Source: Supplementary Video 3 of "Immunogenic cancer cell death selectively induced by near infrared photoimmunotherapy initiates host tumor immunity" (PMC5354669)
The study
The authors treat cultured cells with an antibody linked to the light-absorbing dye IR700, expose them to near-infrared light, and follow the cells with 3D microscopy and immune assays.

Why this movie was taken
It tests the role of the osmotic pressure of the medium. A 3T3-HER2 cell (mouse NIH3T3 expressing HER2) was incubated 24 h with trastuzumab-IR700, then imaged in medium with 50 mM dextran under continuous 700-950 nm light. Imaging is label-free low-coherence quantitative phase microscopy: yellow-green is a rendering of reflected-light signal, not a fluorescent marker. Each volume is 50 slices over 16.4 µm and takes 12 s. Top: oblique view on a grid; bottom: apparently the same cell from the side. Scale bars 20 µm. The clock runs from -48 to 132 s; light presumably starts at 0.

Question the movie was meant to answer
Does the cell's shape or volume change during light exposure in this medium, and if so, how and when?

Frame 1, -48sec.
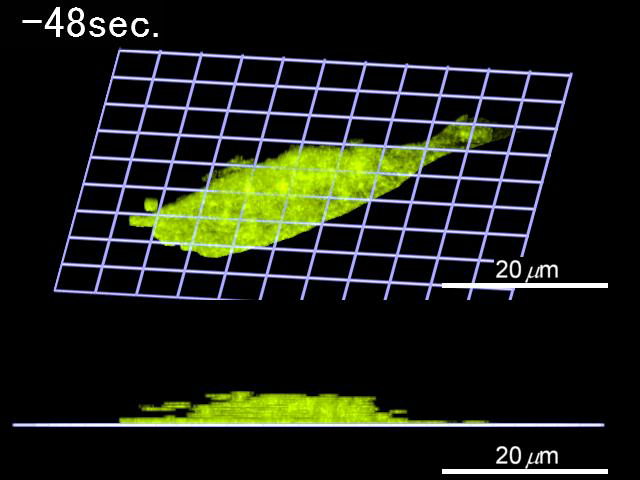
The system is a single adherent mouse fibroblast engineered to carry human HER2. Its volume depends on its plasma membrane: ion pumps, chiefly the Na⁺/K⁺-ATPase, keep out enough salt to offset the osmotic pull of proteins and other solutes trapped inside, while cortical actin and adhesions hold the spread shape. After 24 h, trastuzumab-IR700 should sit on surface HER2, with some probably internalised into endosomes and lysosomes.

In other work, near-infrared light cleaves side groups from IR700, making the conjugate hydrophobic and prone to aggregate. This is thought to damage the membrane, so that ions leak, water follows, and the cell swells, blebs and bursts. Dextran tests the osmotic step: if it is too large to pass through the lesions, it should balance the trapped macromolecules and limit swelling even if the membrane is injured.

Now, before the presumed start of light, the cell is well spread and flat, roughly 45 µm long but only about 4 µm high, tapering into a thin process at one end. It shows no rounding or large blebs, so this is the resting baseline. The small pieces at the blunt end may be thin protrusions only partly captured by the reflection signal. Nothing here shows whether conjugate is bound.

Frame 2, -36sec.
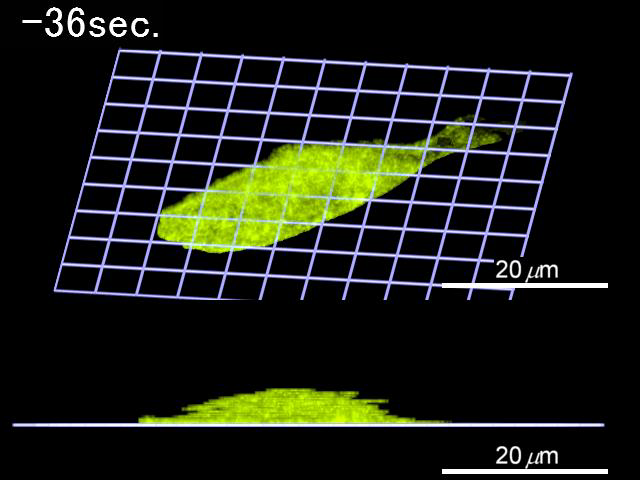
The cell is still holding its resting volume before the presumed start of light, as expected if its membrane is intact and its pumps and cortex are in balance. The cell body keeps its outline and the process stays extended, while peak height remains about 4 µm, with no swelling, rounding or blebbing.

The differences lie at the thin margins. The small pieces beyond the blunt end are gone, the upper surface now reads as a smoother dome, and the tip of the process is fainter. Fibroblasts can retract fine protrusions by a few micrometres in 12 s, but detached pieces vanishing while the opposite end also fades more likely reflects weak reflection near the detection limit. This weakens the earlier suggestion that those pieces were protrusions.

The baseline therefore varies by a few tenths of a micrometre in height and several micrometres at thin edges; a light response would need to exceed that and persist.

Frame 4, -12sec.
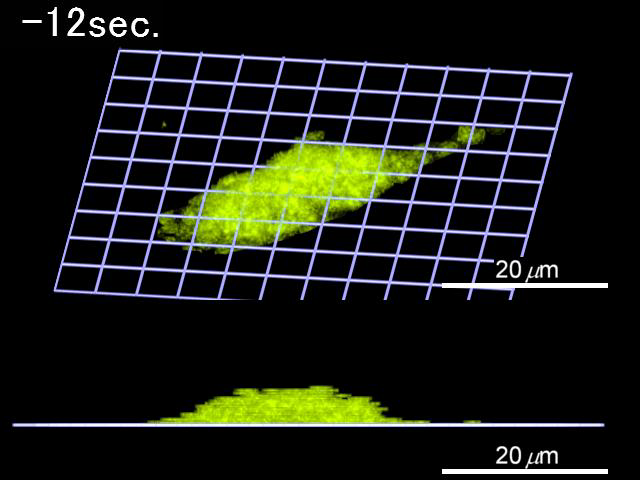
The cell is probably still near its resting volume just before the clock's zero, with water and ions in balance. Its central crest stays near 4.4 µm, and the 5 µm bump on the upper surface at -24 s does not persist, so nothing indicates swelling or blebbing.

The thin periphery, however, changes abruptly within the last 12 s. Around the whole margin the reflection weakens by about a quarter, and the detected area of the process falls by about half, while the cell body reflects slightly more strongly. The blunt end becomes ragged, and the process narrows to a strand with a patch near its tip. Actomyosin could pull in a fibroblast's margin this quickly, but remnants still mark the old blunt edge and the tip patch stays in place, so the cell probably has not retracted; slight thinning of its edges is possible.

A loss at all edges at once, with the body's height unchanged, fits altered illumination better. In related work, baseline scans were taken through a long-pass filter that was removed for exposure (PMC5732807), so treatment light may already have begun during this scan. The change exceeds the earlier flicker and should not be counted as resting variation.

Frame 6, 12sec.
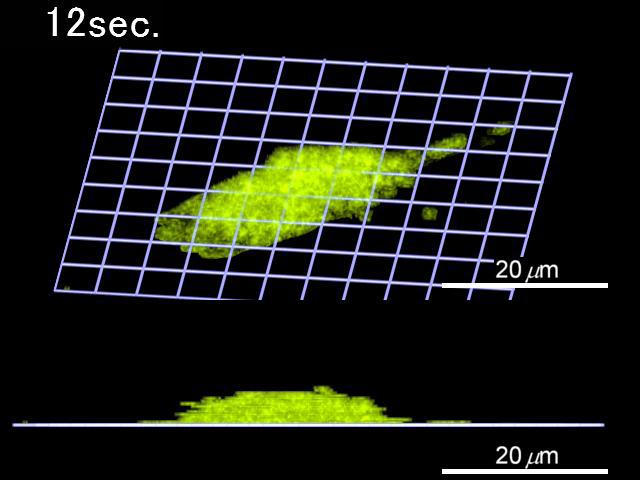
The cell has had at least the first 12 to 24 s of light if exposure began at zero, and up to about 36 s if it began during the -12 s scan, and it shows no sign of net water entry. Most of its upper surface sits at about 4 µm, slightly lower than before, and the small bump near 4.6 µm matches earlier ones. IR700 photochemistry should start at once, but ion leak and water influx would have to build up before volume changed. The lack of swelling therefore can't yet be credited to dextran, nor does it show that the membrane is intact.

The blunt end has filled back in, which supports faint reflection rather than retraction at -12 s, although its margins stay dimmer than in the first three scans and the process is now broken. A low, rounded lobe along the lower flank near the blunt end has lasted from 0 to 12 s. At 12 s the flank near the process also pushes out as a low skirt, with a separate speck a few micrometres beyond it. Either could be thin lamella detected again or new protrusion; no matching dome rises in side view to suggest a large bleb. The steeper, stepped flank at the blunt end and the skirt are new, so they need to persist before they count as a response.

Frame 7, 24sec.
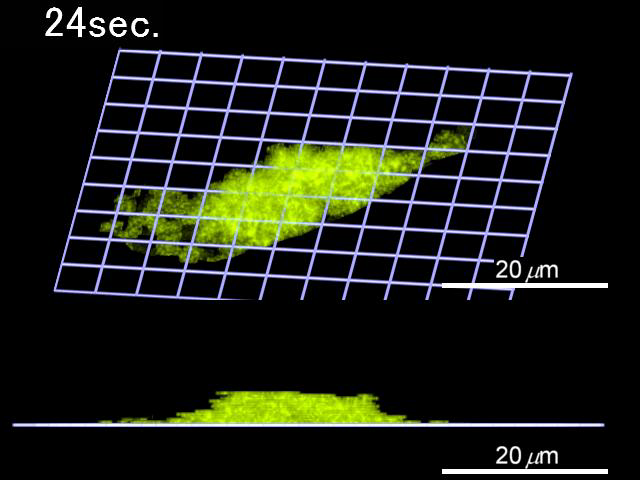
The cell shows no net swelling after roughly 24 s of light. Its peak holds at about 4 µm and the small bump has gone, so any water entry is still too small to raise it above the pre-light range. That fits dextran balancing a leaky membrane, but equally a membrane not yet leaking much. The skirt on the flank near the process has gone too, so it does not count as a response.

The blunt end has changed most. A patchy sheet, mostly under 1 µm high, now reaches about 5 µm farther out, while the thicker flank behind it lies a few micrometres farther in. Actin-driven spreading would have to run near 25 µm/min, far faster than fibroblast lamellipodia usually advance. A bleb could grow that fast, but should become rounded and raised. The sheet is therefore more likely an existing lamella coming back above the detection limit, which revives the first note's reading of the pieces there as thin protrusions, and probably includes the lower-flank lobe.

At the other end the far tip of the process is no longer detected, so the process reads 4 to 5 µm shorter; this could be the same faint detection or a real pull-back. It and the inward shift of the flank, which could be local flattening or cytoplasm moving toward the centre, need to persist.

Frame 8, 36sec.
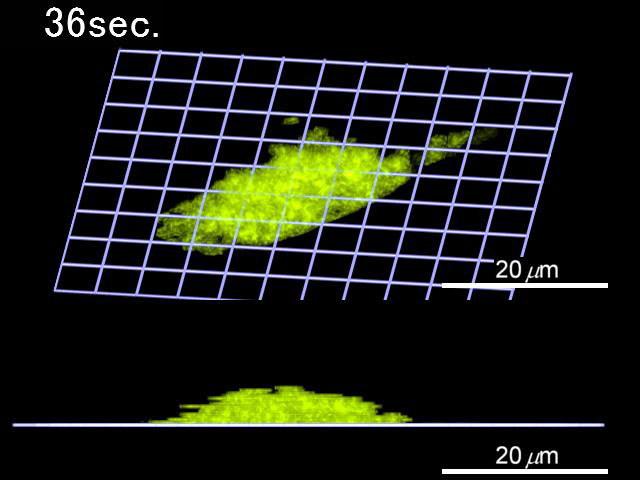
The cell still shows no clear light response after roughly 36 s of light. Its peak has risen from about 4 to 4.6 µm, but that stays within the pre-light range, so any leak through the membrane has not yet produced measurable swelling. Dextran balance and too little damage remain possible.

The thin sheet at the blunt end has disappeared, moving the visible edge in by about 6 µm within one scan, while the process reads farther out but broken. Retraction is possible, but this repeated coming and going fits a thin lamella near the detection limit better. The thicker flank there has spread back outward into a smooth slope, so the earlier inward shift and the idea of cytoplasm moving centrally can be dropped.

A small lobe stands on the upper margin, close to where a smaller one showed at -12 s, and a detached speck beyond it is new. The lobe could be an early bleb, perhaps matching the slight rise at the crest, but its earlier appearance in the same place favours a thin edge being detected again; only persistence or growth would settle it. A narrower, taller profile could likewise mean early rounding.

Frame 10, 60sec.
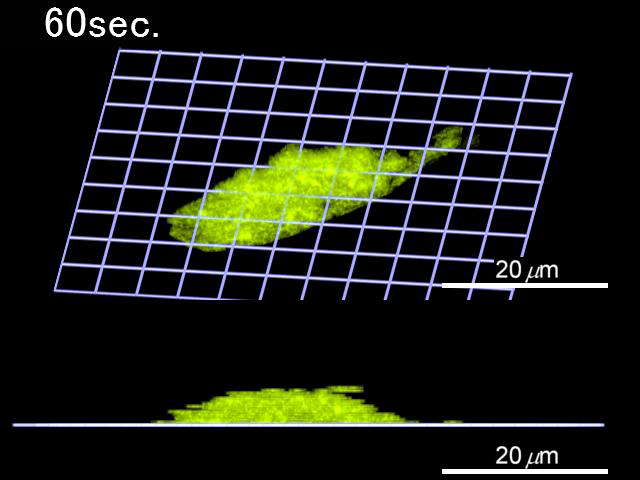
The cell has still not visibly swollen after about a minute of light. Its crest stays near 4.4 µm, within the pre-light range, and the body has not widened, so neither net water entry nor clear rounding is visible. By contrast, a conjugate-treated companion cell from the same study, lit continuously without added dextran, had widened clearly by about 36 s and carried tall, hollow-looking bulges at both ends by about 54 s. Simple lack of time is therefore a weaker explanation here; dextran balancing the trapped macromolecules, or too little bound conjugate to injure the membrane, fits better.

The lobe and speck on the upper margin are gone by 48 s, so the early-bleb suggestion can be dropped: blebs usually take tens of seconds or longer to retract, and this one neither grew nor lasted. The blunt end has a smoother, more compact edge, only about 1 µm farther in, while the process reads as more continuous near the body but fainter at its tip, again within marginal flicker.

A thin ledge about 4 µm long now tops the shoulder toward the process, reaching 4.6 µm. It could be the cap of a small bleb, but it is only a slice or two thick with no dome beneath, so slight movement during the scan or uneven reflection is likelier.

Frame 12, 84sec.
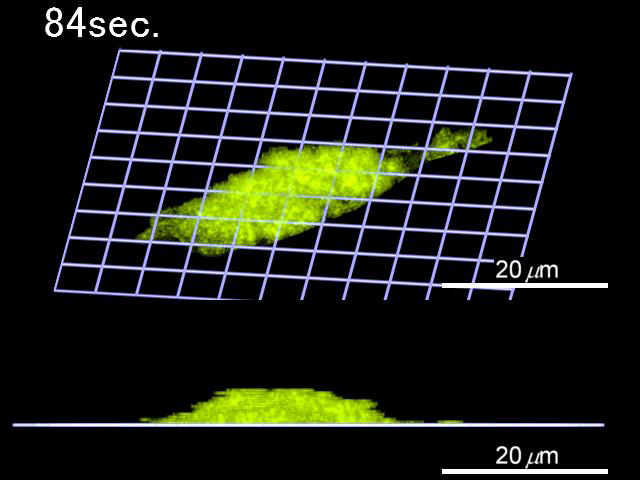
The cell still shows no net swelling after about 84 s of light: its crest is a flat plateau near 4.3 µm, within the pre-light range, and the body has not widened. Any ion leak has therefore not drawn in enough water to show, whether because dextran offsets the trapped macromolecules or because damage remains slight. The companion cell without dextran had swollen well before this, but nothing here shows that this cell bound as much conjugate, so the two can't be fully separated.

The ledge on the shoulder was gone by 72 s, too brief for most blebs, so the bleb-cap idea can be dropped. At the blunt end a thin sheet again reaches about 4 µm farther out, and the low lobe is again distinct at the same place on the lower flank, both present since 72 s. Reappearance in the same places favours a lamella that stayed attached throughout over new protrusion. The process patch likewise reads farther out, with a faint neck, so the process has probably not retracted by more than a micrometre or two.

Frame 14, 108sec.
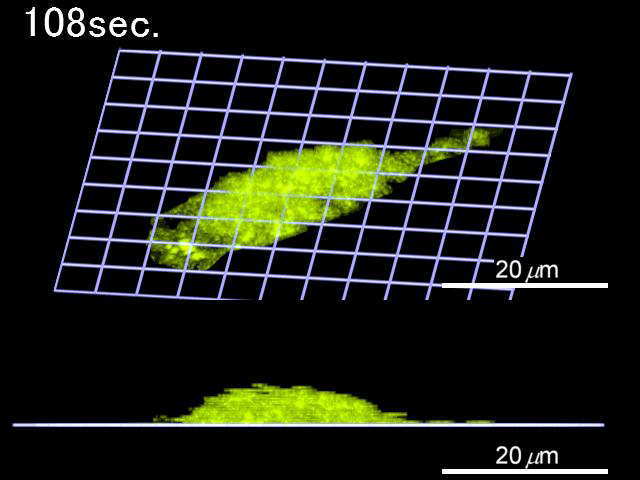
The cell still shows no net swelling at 108 s of light: most of its crest lies near 4.4 to 4.6 µm, with a thin cap at about 4.9 µm, within the pre-light range. The body has not widened or rounded, so any leak has not produced measurable water gain, as expected if dextran offsets the trapped macromolecules or damage is still slight.

The blunt end gives the best evidence yet for a hidden lamella. At 96 s only broken strands traced an arc beyond the lower flank; by 108 s a sheet fills roughly the same area, about 3 µm past the earlier lower lobe. An edge detected before its interior suggests cytoplasm too thin to reflect steadily, rather than new spreading. A nascent bleb remains possible: blebs in light-injured cells can start at the free edge within about 1 µm of the glass (PMC5732807), and in companion cells without dextran they show a rim around a dark interior. Those blebs, however, rise several micrometres, whereas this sheet stays mostly under 1 µm high. Its bright patches are new, possibly ruffles or slight thickening, and need to persist to count as a response.

The process reads almost continuous to its tip, again arguing against retraction.

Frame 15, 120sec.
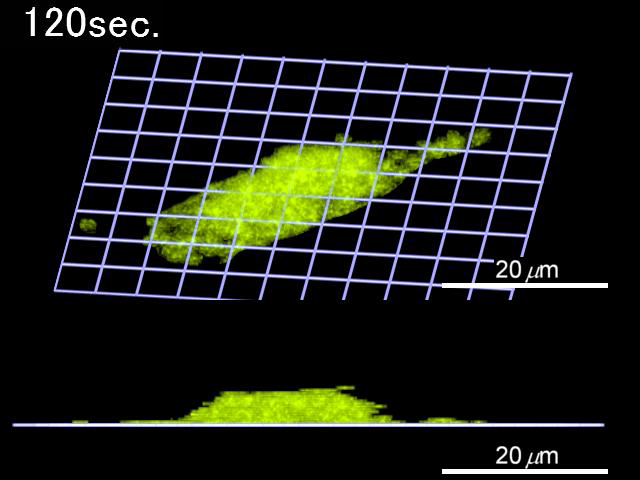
The cell still shows no net swelling after about two minutes of light. Its top is a plateau near 4 µm, rising to about 4.3 µm toward the process, and the body has neither widened nor rounded. Continued stability fits dextran limiting water entry, but an insufficiently leaky membrane remains possible.

The blunt-end sheet has lasted since 108 s, as expected for a real, attached lamella. Its bright patches have faded and its lower edge is notched, so the suggested ruffles or thickening can be dropped.

A new nub on the upper margin near the process lines up with a thin cap at about 4.5 µm in side view, so both probably show one spot on the cell's top. It could be a small bleb, but a cap one or two slices thick without a dome favours uneven reflection. A flat speck beyond the blunt end is new; nothing shows that it came from the cell. The process is broken again, within its usual flicker.

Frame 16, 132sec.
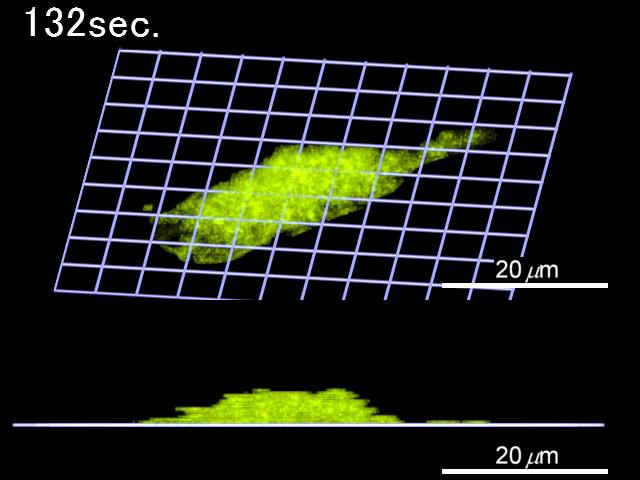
The cell ends the movie without detectable swelling, rounding or sustained blebbing after about 132 s of light. Its crest lies near 4 µm, with two low caps at about 4.3 µm, and the body stays spread. Its side profile has varied by about 3% since -12 s without a trend, but because height flickers by a slice, a volume gain of roughly 10% could be missed.

The nub near the process and its cap are gone, so the small-bleb idea can be dropped, as can any link between the vanished far speck and the cell. The lamella's notched lower edge is a smooth arc again and has not risen into a dome, and the process reads almost continuous, which supports attached, weakly reflecting margins. Those margins never regained the brightness they had before -12 s, so slight thinning can't be excluded. A new ledge on the blunt-end flank, nearly 2 µm high, has no later frame to test it.

The result fits dextran offsetting the osmotic pull of trapped macromolecules: companion cells without dextran swelled within about a minute. But slight damage would look the same, and so would a cell without conjugate, since the companion cell in the next video also kept its volume. Nor does stable volume show an intact membrane: in another pore injury, a large polymer blocked lysis while a small dye still entered (PMC9415803).

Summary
A mouse fibroblast carrying human HER2 holds its volume because ion pumps offset the osmotic pull of trapped macromolecules, while its cortex and adhesions keep it spread. In other work, light makes antibody-bound IR700 aggregate and injure the membrane (PMC9646249); salts are thought to leak, water follows, and the cell swells and blebs. Dextran too large to enter should remove much of that pull.

From -48 to -24 s the cell was flat, about 45 µm long and 4 to 5 µm high, with one thin process. At -12 s its margins dimmed by about a quarter and the detected process area fell by about half, while the body kept its height; the margins stayed dim to the end. This single lasting change probably reflects altered illumination, perhaps light starting before the clock's zero, although slight thinning of the edges is possible. From 0 to 132 s the body stayed spread, with its crest at about 4 to 4.6 µm. Small lobes, skirts, ledges and caps (12, 36, 60 and 120 s) did not last, so they were probably not blebs. The blunt-end lamella came and went, clearest at 96 to 108 s, probably because thin cytoplasm reflects weakly. Neither conjugate binding nor membrane leak was visible.

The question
The cell showed no sustained swelling, rounding or blebbing, so there is no onset to time. Its side profile varied by about 3% from -12 to 132 s, without a trend; a volume gain of roughly 10% could be missed. The profile did drop about 9% between the first three scans and the later ones, but in step with the margin dimming, so it can't be read as shrinkage.

The study's companion movies give this weight. A conjugate-treated cell without dextran under continuous light widened clearly by about 36 s and bulged at both ends by about 54 s; another, lit for only 5 s, gained about 15% in side profile by 60 s and 27% by 120 s, then formed a large bleb. A gain of that size would have been seen here. The mechanism is still only partly answered: the result fits dextran preventing swelling, but a weakly labelled cell, or an unconjugated one if this is Video 4, would look the same, and the companion movie filed as that control also held its volume. These are single cells, and this one is much flatter. Replicate cells with measured conjugate and a membrane-leak marker would separate the possibilities.

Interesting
1. The cell did not progressively shrink under light. Salt leak with excess external dextran should draw water out, so dextran may roughly balance the trapped macromolecules, or the membrane may hardly leak. In another pore injury a large polymer blocked lysis while a small dye still entered (PMC9415803), so stable volume and leak can coexist. Low confidence; vary dextran concentration while measuring volume and dye entry.

2. The body stayed spread and the process stayed extended to within a few micrometres through 132 s. Calcium entering through lesions could trigger actomyosin contraction, but none is evident, so calcium entry may be small or contraction slow or impaired. The lack of strong contraction is moderately certain, the cause is not; image calcium and myosin, with and without dextran.

3. A lamella at the blunt end repeatedly reappeared in similar places, and its rim was detected at 96 s before its interior filled at 108 s. Its thin cytoplasm probably stayed attached. Rapid ruffling, or a bleb that started at the edge and failed to inflate, is possible, since light-injured cells bleb first at the periphery near the glass (PMC5732807). Low to moderate confidence; combine a membrane label with TIRF or interference reflection, and include unlit cells.

